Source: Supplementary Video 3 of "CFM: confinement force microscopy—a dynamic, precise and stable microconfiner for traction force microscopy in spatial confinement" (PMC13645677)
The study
The authors built a device that holds live cells between two bead-containing polyacrylamide gels at a set, adjustable spacing, and calculate the stresses on the bottom gel from bead displacements.

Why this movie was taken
It is an example of the device used on immune cells. The cells are neutrophils, which the methods describe as differentiated from mouse HoxB8 cells, held at a 3.6 µm gap between a soft bottom gel (1.2 kPa) and a stiffer top gel (21 kPa). No drug is mentioned. Left: F-actin (LifeAct-GFP, white on grey). Middle: lateral (in-plane) stress on the bottom gel, 0 to 400 Pa, blue low and red high. Right: normal (vertical) stress on the bottom gel, in Pa; in the paper's convention positive is pushing into the gel and negative is pulling up. Scale bars 20 µm. The stress panels carry a clock, which reads 00:00 min in both the first and last frames, so the panels may not play together; frame interval and duration are not stated.

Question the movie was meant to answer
How do neutrophils behave at this gap, and what lateral and normal stresses, if any, do they exert on the bottom gel, and where?

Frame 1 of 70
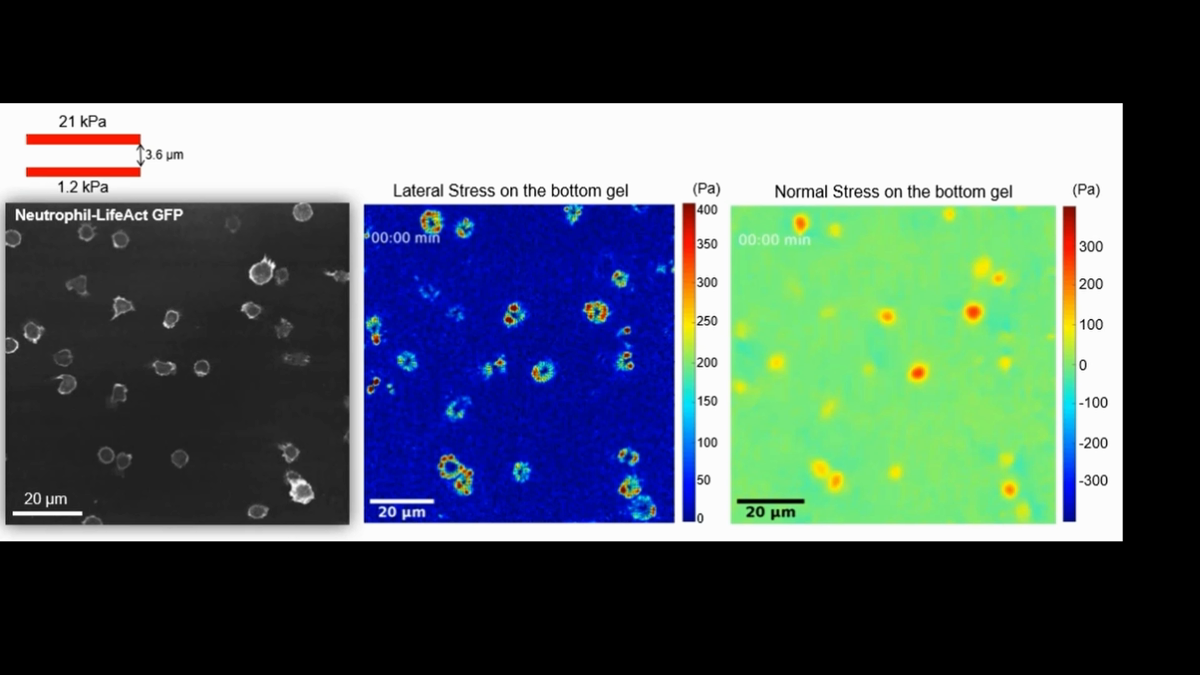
These are mouse HoxB8-derived neutrophils, cells that crawl by amoeboid movement: actin polymerises at the front, while myosin contracts the cortex and rear. In other work, confined cells can move without integrin adhesion by relying on friction against the surfaces around them (PMC12889812). Here a 3.6 µm gap, probably shallower than an unconfined neutrophil is tall, holds the cells between two gels, and the softer bottom one reports their forces. The experiment asks whether the cells pull laterally, push vertically, or both, and where.

The cells are already loading the gel. LifeAct marks a thin cortical rim of F-actin around most of them; some are round, while others are angular or carry actin-rich protrusions, suggesting different degrees of polarisation. Many press downward, with normal stress positive beneath the cell body and reaching roughly 250 Pa under the strongest. Lateral stress instead forms rings with low centres, often broken into one or two hotspots at or beyond the 400 Pa display limit. A cell body bulging into the soft gel would shear it around its edge this way, but cortical contraction through peripheral contacts could contribute, and the map gives magnitude without direction. Load varies between neighbours, and one of the brightest F-actin cells has little matching lateral stress, so F-actin signal alone probably does not predict force, although the panels may not show the same moment. A single frame cannot show migration.

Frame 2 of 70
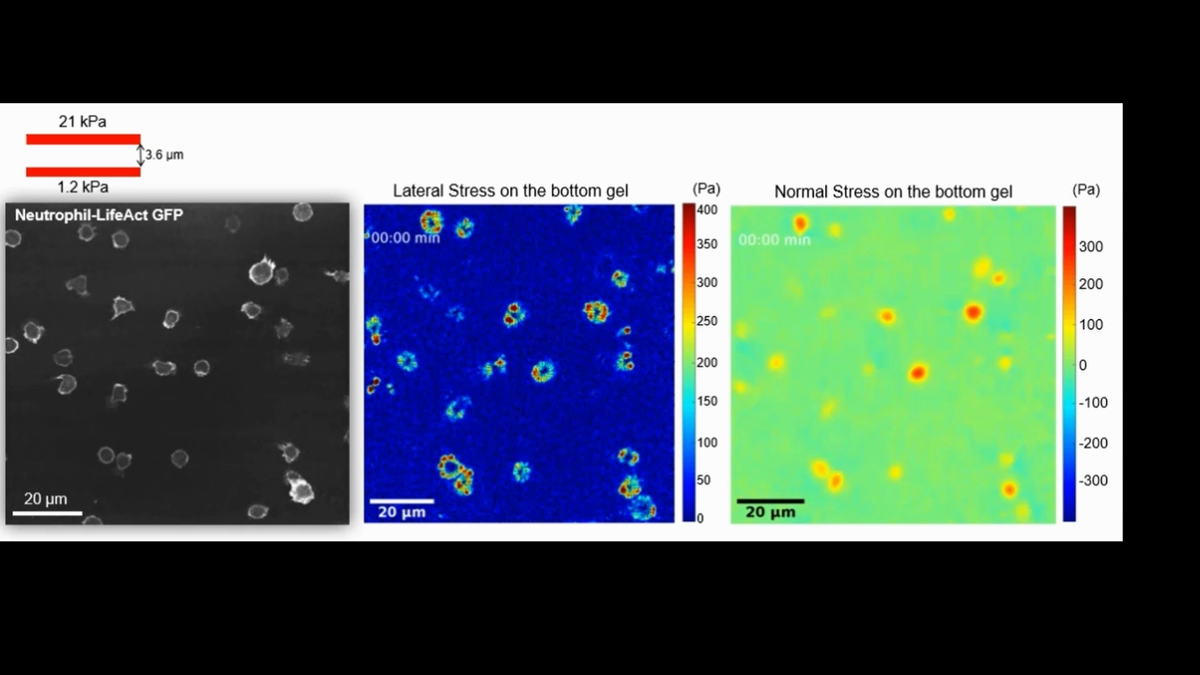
The neutrophils show no detectable change here: each keeps its cortical F-actin outline, the same lateral-stress hotspots sit on the same cells, and the downward loads beneath the cell bodies are unaltered. Both stress clocks still read 00:00, so this may be the same time point shown again, and the match cannot be taken as evidence that the cells are stationary or holding a steady force. Actin-rich protrusions in leukocytes can remodel within seconds, so even fine details staying identical probably means that little or no biological time has passed. Whether the lateral hotspots are transient contacts or persistent ones, and whether the vertical push stays with a cell as it moves, remains open.

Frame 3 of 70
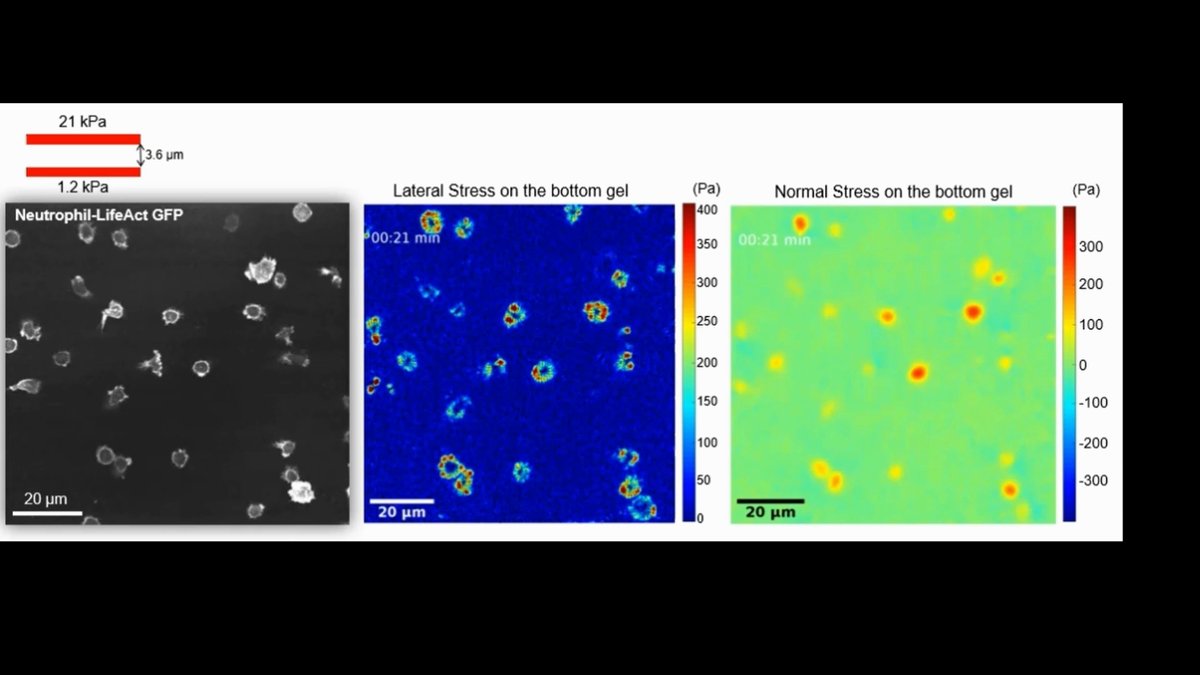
The neutrophils' F-actin changes shape almost everywhere at once, too abruptly to read as a cell response. Nearly every cell is reshaped and brighter in one step, including cells whose load on the gel hardly alters, while the stress maps advance by only 21 s. A real response would not be expected to change so many separate cells together. The F-actin view has most likely switched to another time, so this difference says nothing about how fast the cells remodel.

What can be read is each cell's state now. One cell has a bright, compact body trailing a thin process, probably an unretracted rear. Another is a fan with a beaded, actin-rich edge and a tapered opposite end, as expected if it is polarised, though its direction of travel is not established. A third, near the edge of the field, is tapered with a broad end. Two of the brightest cells carry F-actin over broad, ruffled areas.

The stress maps themselves change little over the 21 s. The strongest downward loads stay beneath compact cells with lateral stress around them, while the fan-shaped cell pushes only weakly, near 50 Pa. The faint load beneath the tailed cell becomes clearer, from about 40 to 70 Pa. The compressed cell body therefore probably dominates the normal load.

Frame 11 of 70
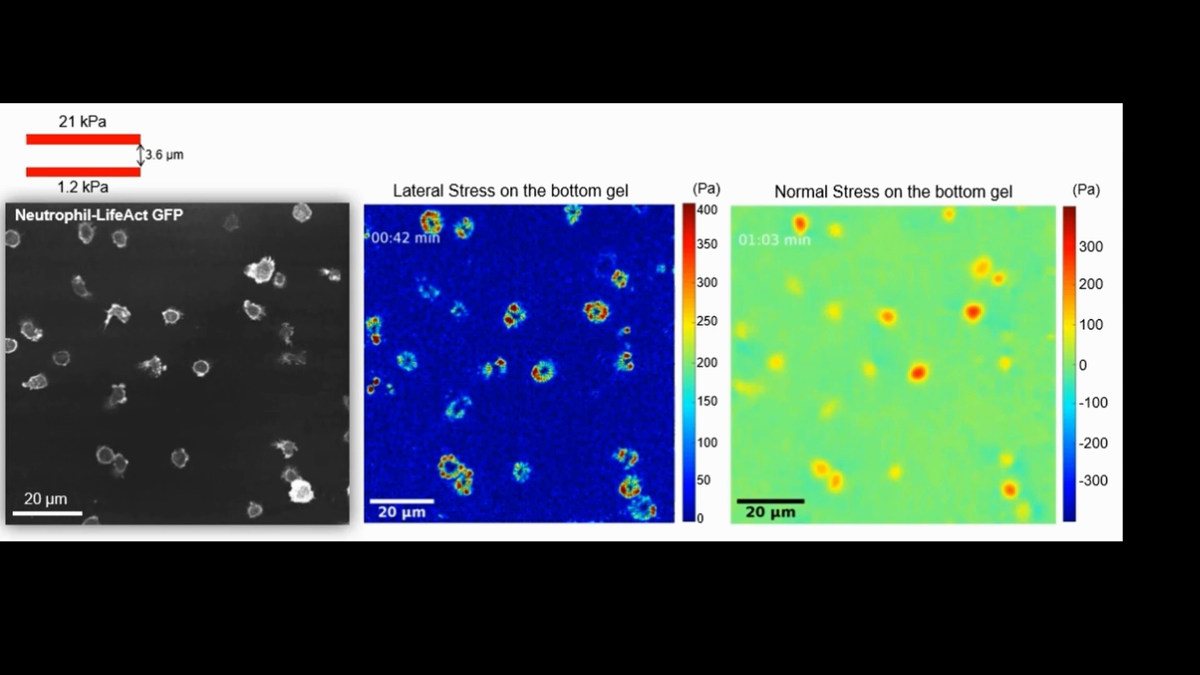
The neutrophils now show directed movement, modest and limited to the polarised cells. The tapered cell pulls in its tail by 3–4 µm while its broad front moves about 2 µm the other way, ending shorter and studded with F-actin foci; rear contraction by myosin is the likely driver. The tailed cell spreads its actin-rich body away from its thin process, which persists, supporting the reading of a slow rear. The fan-shaped cell's beaded edge breaks into separate clusters and inches forward, so the fan is probably its front. The large ruffled cells draw in their edges.

Round neighbours stay put, and the strongest downward loads and lateral rings stay with compact cells. The downward load beneath the fan-shaped cell rises from about 45 to 75 Pa and that beneath the tailed cell from about 70 to 85 Pa, still weak, so protrusion and small advances need little extra force on the bottom gel. One large ruffled cell also presses harder, from about 100 to nearly 140 Pa, with almost no lateral ring. The stress clocks now disagree (00:42 lateral, 01:03 normal), so these comparisons cannot establish which change came first.

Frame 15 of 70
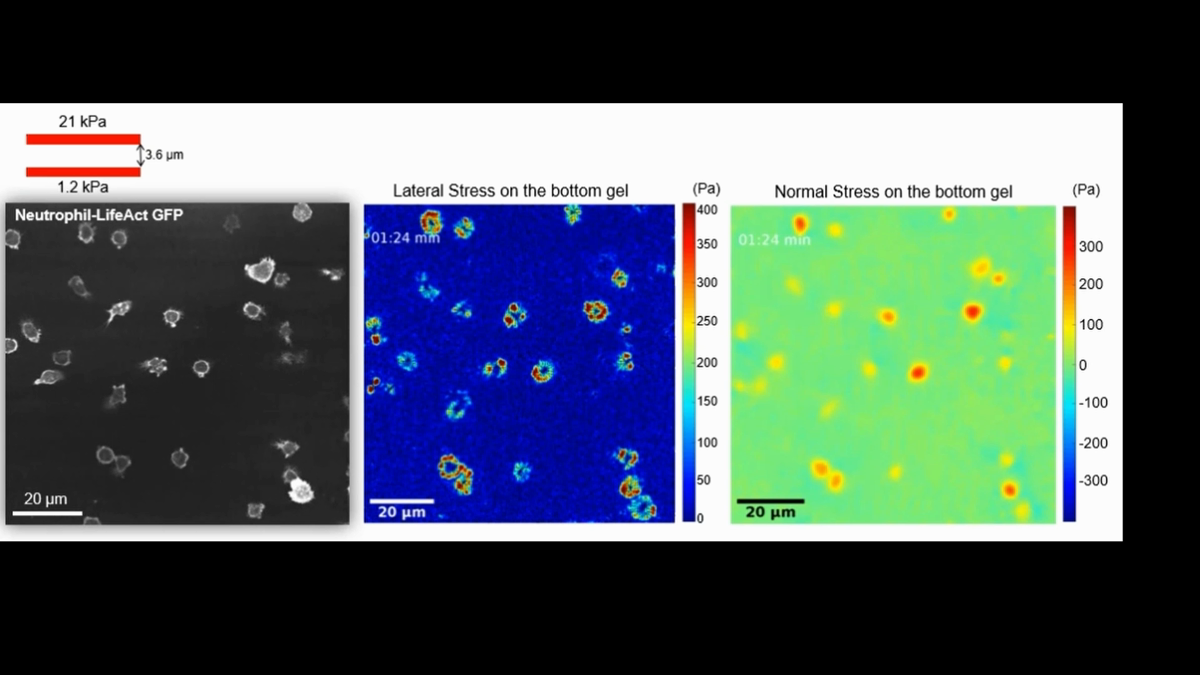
One neutrophil has moved into effective amoeboid migration. The tapered cell loses its scattered actin foci, spreads into a smooth-edged wedge, then narrows and extends a faint, diffuse front while its bright, actin-rich tail follows. By the scale bar it advances about 4 µm, with front and rear moving together, so protrusion and rear retraction are now coupled. The dim leading region could be an actin-poor, bleb-like protrusion or a thin lamella partly out of focus.

Movement stays cell-specific. The tailed neutrophil gathers and re-extends its body without detaching its tail, and the fan-shaped cell rearranges its actin clusters with no clear net advance, so calling that side its front remains tentative. Compact neighbours form only short-lived cortical protrusions.

Both stress clocks now read 01:24. A weak downward load of about 60 Pa moves forward with the migrating cell's body, without a matching surge in lateral stress. Two saturated lateral hotspots and a faint downward patch stay where the cell used to be, now with no F-actin visible over them. They could be material left stuck to the gel, a lasting local deformation or a measurement artefact, but they are not live traction from this cell. Crawling here therefore probably needs little force on the bottom gel, though the unmeasured top gel could share it.

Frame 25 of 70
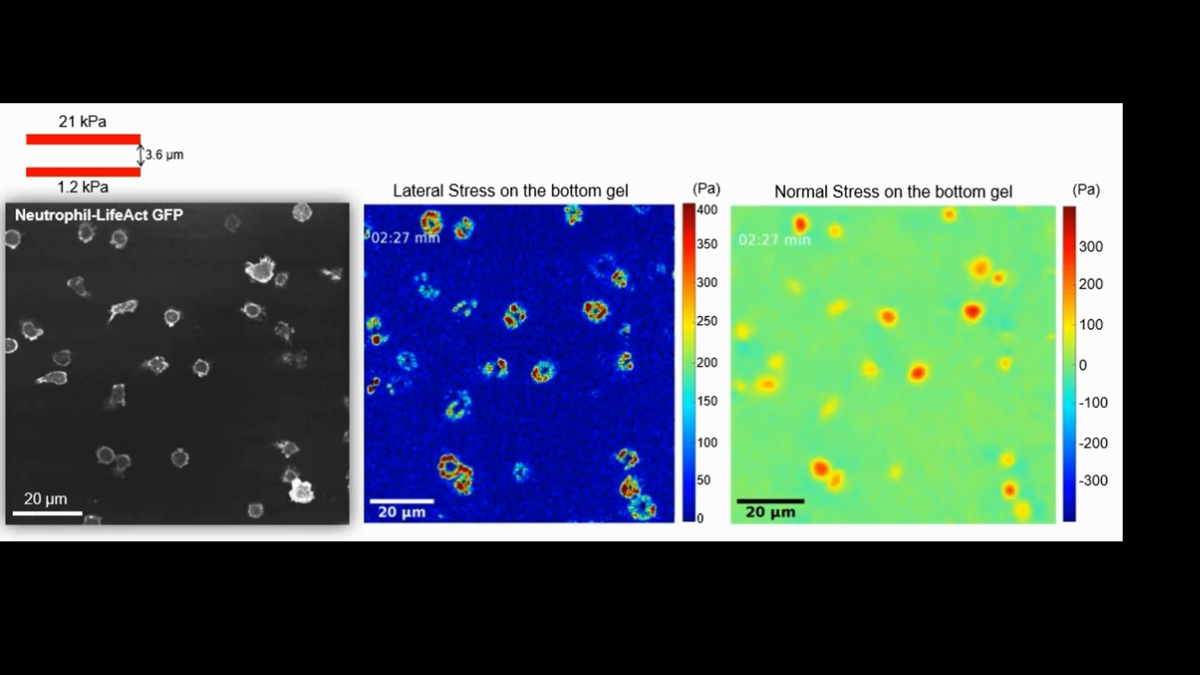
The polarised neutrophils keep changing shape over about a minute, and several cells now push harder on the gel. The tailed cell stretches: its body extends away from the thin process by 1–2 µm while the tail end stays largely in place, so protrusion is outrunning rear retraction. Its weak downward load lengthens and falls to about 50 Pa before returning to near 95 Pa, and its lateral hotspots spread into a short chain without strengthening, so the force pattern follows cell shape.

The migrating cell, now elongated beside a dim neighbour, slows after a further 1–2 µm and then pushes much harder, from about 60 to 150 Pa with little lateral rise. The large, ruffled F-actin-rich cell also presses more firmly, from about 130 to 175 Pa, yet its lateral ring stays faint. Cortical contraction raising internal pressure, or a bulky nucleus shifting within the gap, could explain this; LifeAct cannot distinguish them. Crawling cells are therefore not always weak pushers, as the earlier notes implied.

Compact cells diverge. Some keep a steady load and ring, but one of an adjoining pair rises from about 165 to 245 Pa and another round cell from about 175 to 215 Pa, so staying in place does not mean pushing at a fixed level.

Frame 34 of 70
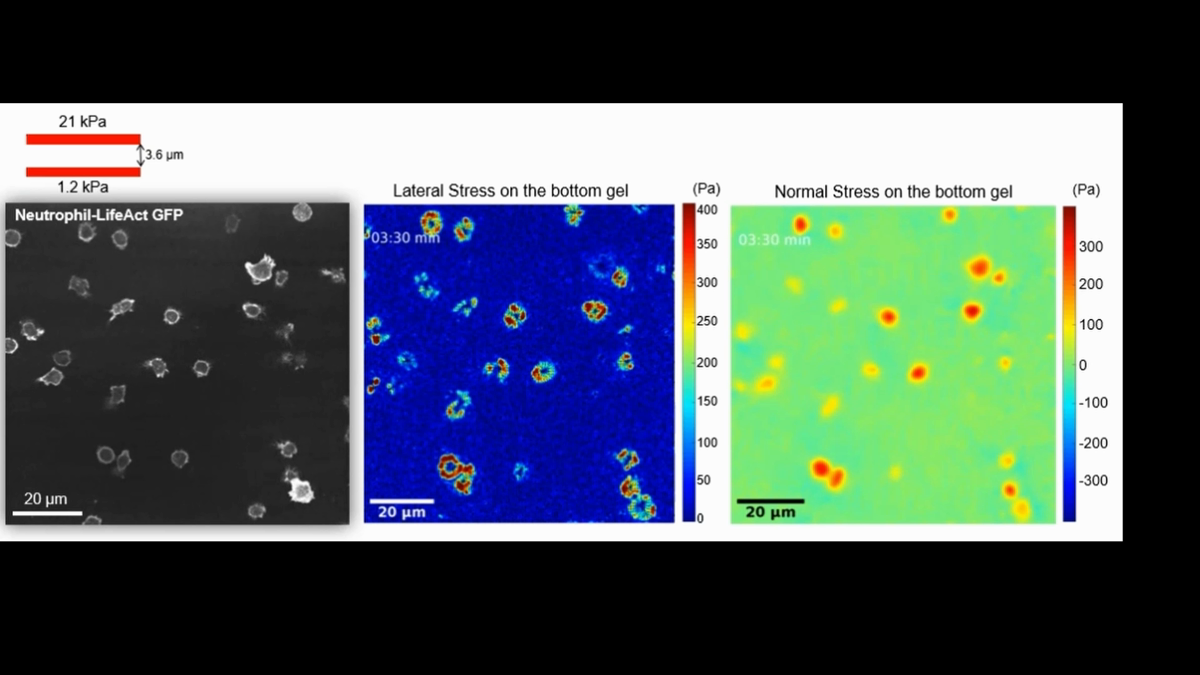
Two neutrophils that had been stretching now shorten, while many others push harder on the gel. Over about a minute the tailed cell draws in its long body, and its downward load contracts to a smaller, weaker patch, from about 95 to 80 Pa, so the earlier extension did not become sustained travel. The migrating cell beside its dim neighbour also gathers into a compact wedge and stops advancing; its recent rise in push eases only slightly, from about 150 to near 135 Pa, so most of the gain is kept.

The large, ruffled F-actin-rich cell throws out spiky protrusions and then becomes more angular. Its downward load climbs steadily from about 175 to 250 Pa, but its lateral ring stays faint. Both members of the adjoining pair press harder, the weaker one from about 160 to 240 Pa, and two compact cells gain about 50 Pa each. Another compact cell stays near 275 Pa, and two dim round cells do not gain at all. A general narrowing of the gap could contribute to such a widespread rise but would not alone spare these cells. Cortical tension raising internal pressure is a plausible addition. With little upward pull visible around the cells, the top gel probably carries the opposing push, so they brace between both surfaces.

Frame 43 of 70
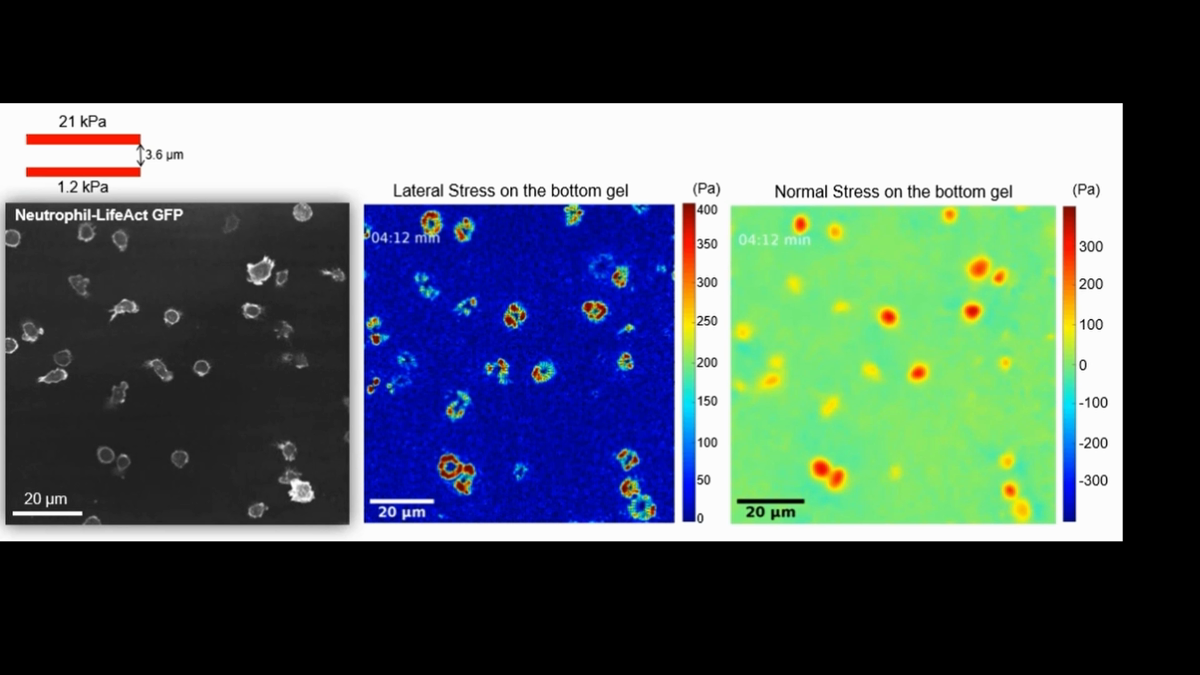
Several polarised neutrophils extend again over about 42 s, so shortening was one phase of a stretch-and-contract cycle. The migrating cell beside the dim neighbour lengthens from its compact wedge, and its downward load stretches along the body but keeps its strength, near 140–155 Pa. Lengthening therefore does not by itself relieve the push.

The fan-shaped cell near the middle, recently rounded and spiky, polarises into a tapered shape. Its lateral-stress pattern extends along the lengthening side, suggesting that the new protrusion engages the bottom gel, although its total lateral stress does not grow and its downward load slips from about 115 to 100 Pa. It is redistributing its grip more than strengthening it. The tailed cell reshapes its body but keeps its process, with little net travel and only a weak load.

The large, ruffled F-actin-rich cell stays angular and holds its recent push near 250 Pa, still with a faint lateral ring, so that rise was not just a brief spike. Among compact cells, one stays level near 280 Pa, while a round cell above 270 Pa and both members of the adjoining pair climb a further 30–50 Pa. Saturated hotspots could hide lateral changes above 400 Pa.

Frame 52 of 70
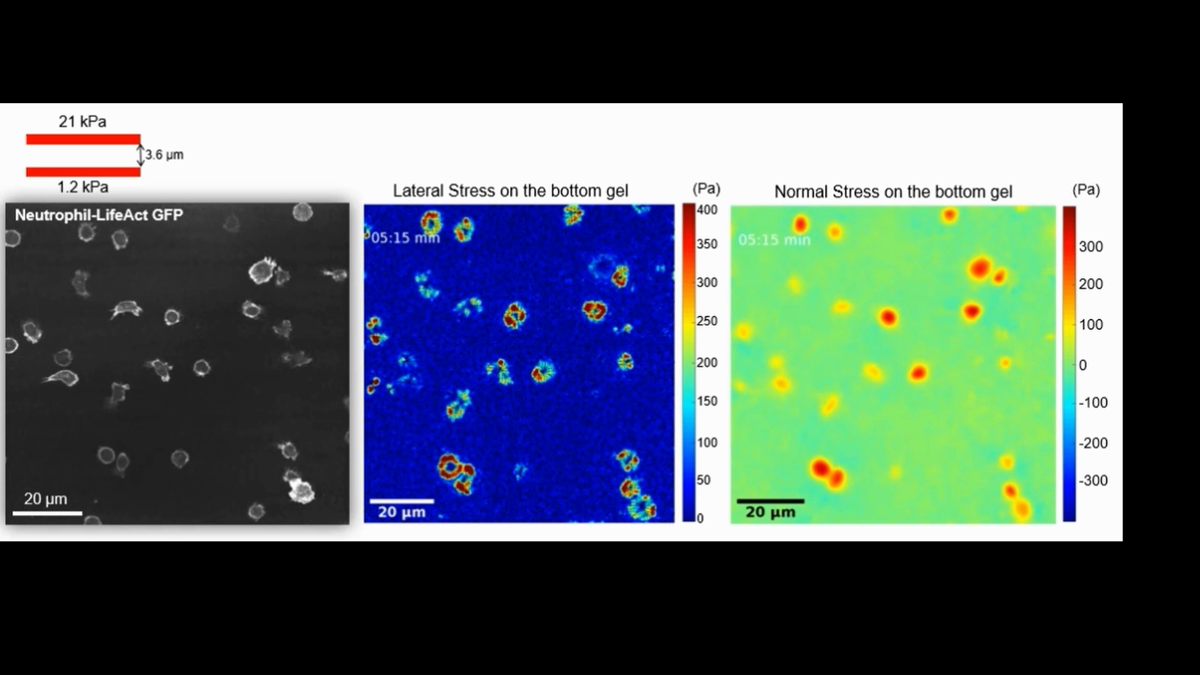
Two polarised neutrophils shift their bodies and downward loads over about a minute, so the push travels with the bulk of the cell. The migrating cell separates slightly from its dim neighbour: it passes through a triangular shape, then stretches again with a broad, actin-rich body ahead of a thin tail. Its load moves forward by 2–3 µm with that body and ends near 140 Pa, about as strong as before. Where the thick body sits, perhaps with the nucleus, therefore probably sets where the cell pushes.

The tailed neutrophil also stretches and arches. Its lateral hotspots weaken as its downward load rises from about 65 to 85 Pa, so the two stresses can change in opposite directions. It may be releasing a contact while its body settles into the gap. The middle tapered cell does the same more clearly: its load moves slightly forward and rises from about 100 to 115 Pa while its total lateral stress falls by roughly a third.

The large, ruffled cell rounds up but pushes a little harder, near 280 Pa, so its load does not depend on its spikes. Compact cells remain strongly loaded in place.

